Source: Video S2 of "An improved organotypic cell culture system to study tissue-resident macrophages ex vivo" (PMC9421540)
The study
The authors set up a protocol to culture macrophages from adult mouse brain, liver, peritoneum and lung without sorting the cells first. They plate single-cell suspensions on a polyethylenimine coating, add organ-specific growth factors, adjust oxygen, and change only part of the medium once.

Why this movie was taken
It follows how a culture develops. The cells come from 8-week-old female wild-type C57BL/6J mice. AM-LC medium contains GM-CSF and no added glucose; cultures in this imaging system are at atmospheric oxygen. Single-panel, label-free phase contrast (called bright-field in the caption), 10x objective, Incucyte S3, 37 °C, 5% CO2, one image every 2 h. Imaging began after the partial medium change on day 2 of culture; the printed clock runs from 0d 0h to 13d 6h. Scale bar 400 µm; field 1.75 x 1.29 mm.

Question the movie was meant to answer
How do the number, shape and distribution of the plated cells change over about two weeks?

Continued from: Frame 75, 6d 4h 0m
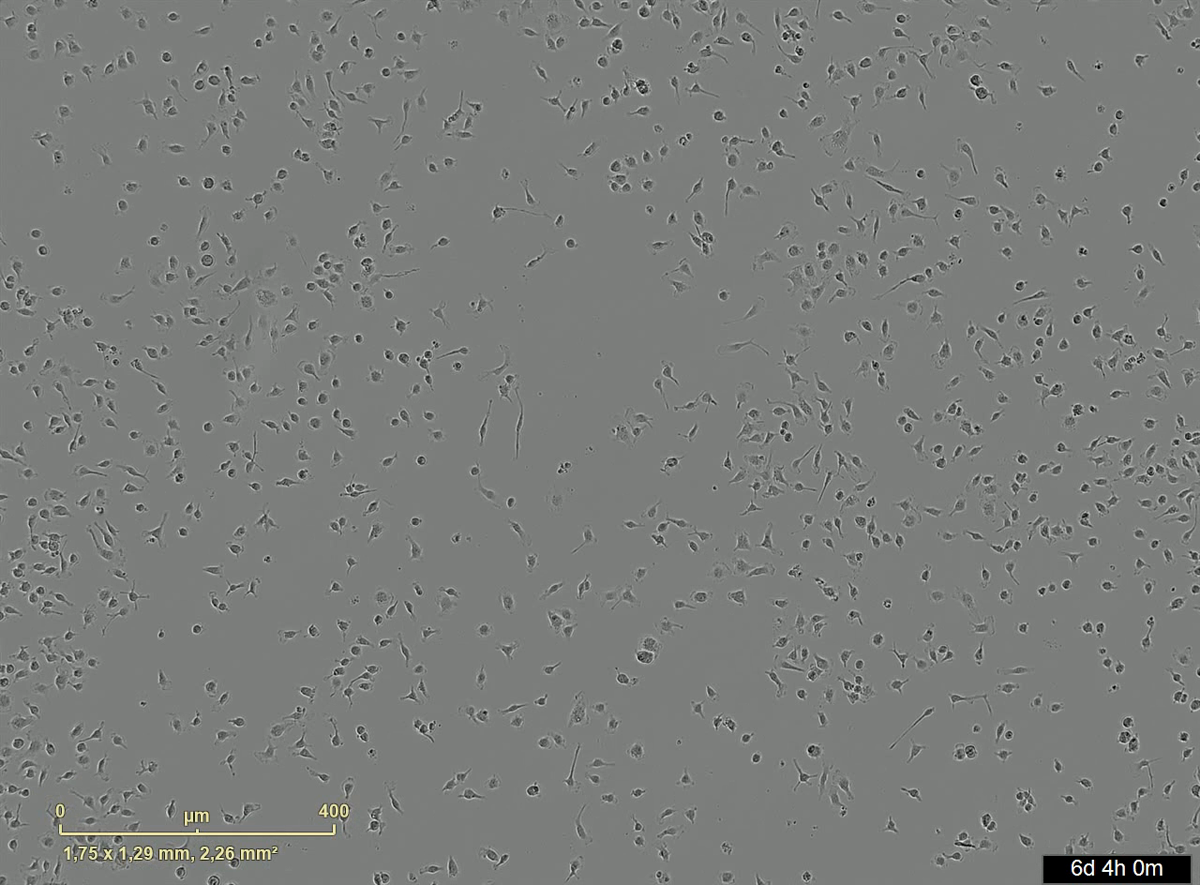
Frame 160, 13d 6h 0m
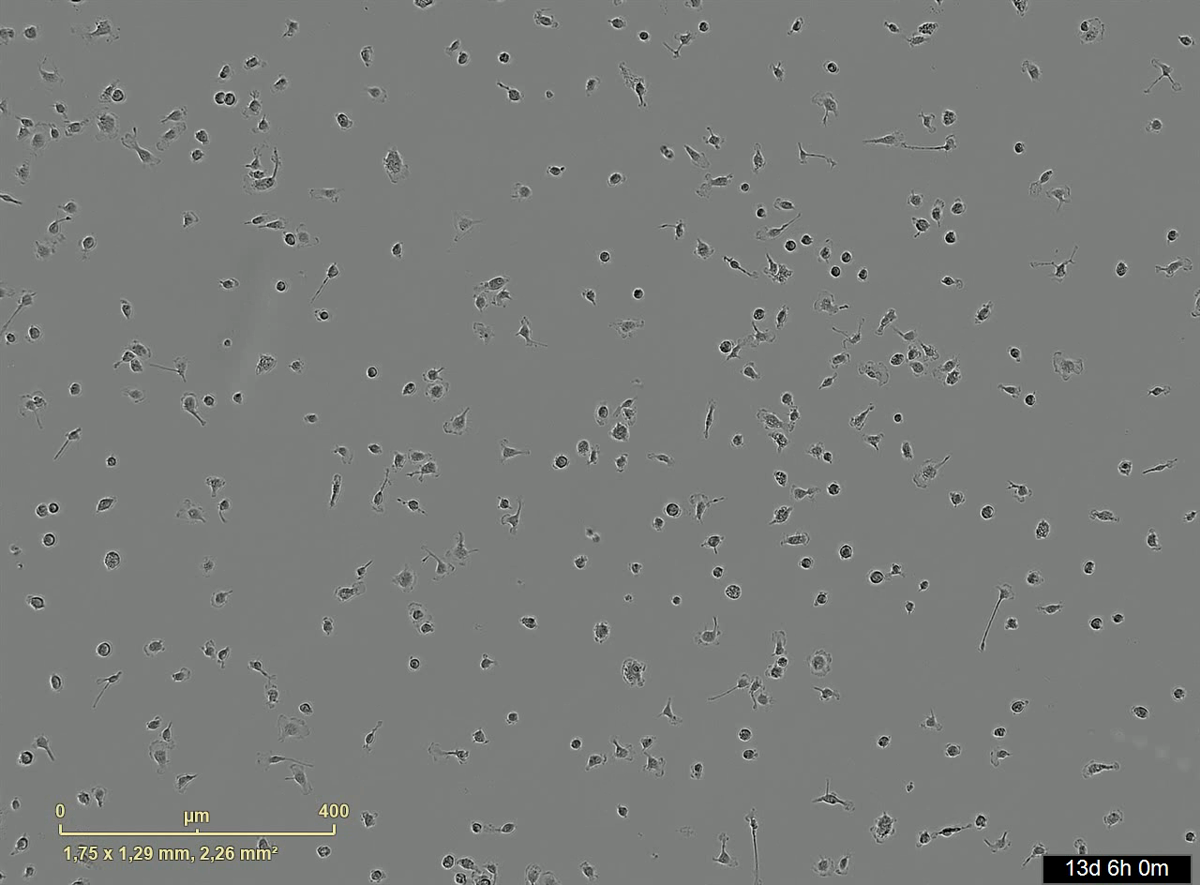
The culture has gone through a steep die-back and settled into a much slower decline. Over seven days the population falls by roughly 60%, to about 350 cells, but most of that loss, perhaps 85%, is over by about 9d 2h; the remaining cells then dwindle by only about a fifth in four days. A sensitive fraction was probably lost first, leaving cells that survive on less growth factor, or a smaller population that the remaining medium can support. The former foci have lost most, while the once-sparse centre has lost only about a quarter, leaving an almost even scatter. Open substrate again argues against lack of space. Growth factor or nutrient depletion is plausible after a single partial medium change, but cannot be tested here. Touching round pairs are now few, so division probably no longer offsets loss.

Many survivors are compact, round and dense, either resting, weakly attached or dying. Others have broad, ruffled margins or grainy, vacuole-like contents, and between 10d and 11d some still crawled tens of micrometres in 2 h, trailing long tails. During the steep loss, cells in the upper right broke into clusters of small bodies, as in apoptosis, which stayed in place for 20 h or more before fading, so clearance was slow there. Little debris remains now, through uptake by phagocytes, breakdown or detachment. Rounded, granular cells suit alveolar macrophages but do not exclude bone marrow-derived ones.

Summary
Freshly isolated mouse cells, from lung or bone marrow, passed through selection, expansion, die-back and a slow decline. The medium should favour macrophages: GM-CSF, acting through PPARγ, supports alveolar macrophages in a lung culture (PMC9057586), and M-CSF would support bone marrow cells, though no marker identifies them here. From 0d 0h to 0d 4h, mostly small round cells and fragments lay loosely on the substrate and many shifted between images, while a lone spindle held on. By 0d 20h about two dozen cells had spread, some crawling, while loose bodies thinned out. By 2d 22h a few hundred spread cells gathered around foci, partly because round cells flattened and partly because cells divided; round cells split and their daughters respread by 3d 0h. By 4d 22h the population had a little more than doubled again, to about 900–1,100. It held level to about 5d 8h, then fell although bare substrate remained. Most of the loss was over by about 9d 2h, and about 350 cells were left at 13d 6h, many compact and round, others ruffled, granular or, a few days earlier, still crawling. Exhausted growth factor or nutrients could explain this, but were not measured.

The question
The movie answers it largely. Larger cell bodies stay near 220 until about 1d 14h, rise to about 370 at 2d 22h and peak between about 4d 18h and 5d 8h. They then fall by roughly 60% between 6d 4h and 13d 6h, mostly before 9d 2h. During growth the doubling time is about 36–40 h. Shape goes from round, to long spindles (2d 22h), to shorter cells (4d 22h), to a mix of compact round and broad, granular cells (13d 6h). Distribution goes from scattered, to focal, to broad populations around a sparse centre, to a nearly even scatter. These trends are clear, but the counts come from one field and vary with the counting method, debris obscures the starting number, and cell identity is not shown. The cleaner starting field than in the companion culture leans toward bone marrow, but does not settle it.

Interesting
1. Cells expand from foci, including the early large cluster (0d 0h to 2d 22h). A few founders may produce most of the population, or cells may attract or support one another. Aggregates can also seed cells: a knot that appeared by 4d 22h was replaced within 2 h by a group of separate cells. Focal growth is fairly certain; clonality is not. Multicolour lineage labels or finer time-lapse tracking would separate these.

2. Growth stops while substrate is open, crowded areas lose most cells, and the loss then slows sharply after about 9d. This argues against lack of space and suggests depletion or local competition, followed by a smaller population that can be sustained, or a hardier subset. I am confident of the pattern, not the cause. Adding fresh medium, the growth factor alone or glucose alone at day 5, with EdU and annexin V, would test it.

3. Small debris thins as cells multiply, but fragments of dying cells lingered in place for 20 h or more during the steep loss (6d 14h to 7d 10h). Survivors may engulf dead neighbours, which could account for their granular contents, yet clearance is not fast everywhere; drift and breakdown remain possible. pH-sensitive labelling of apoptotic cells, with and without cytochalasin D, plus a neutral lipid stain, would show it.

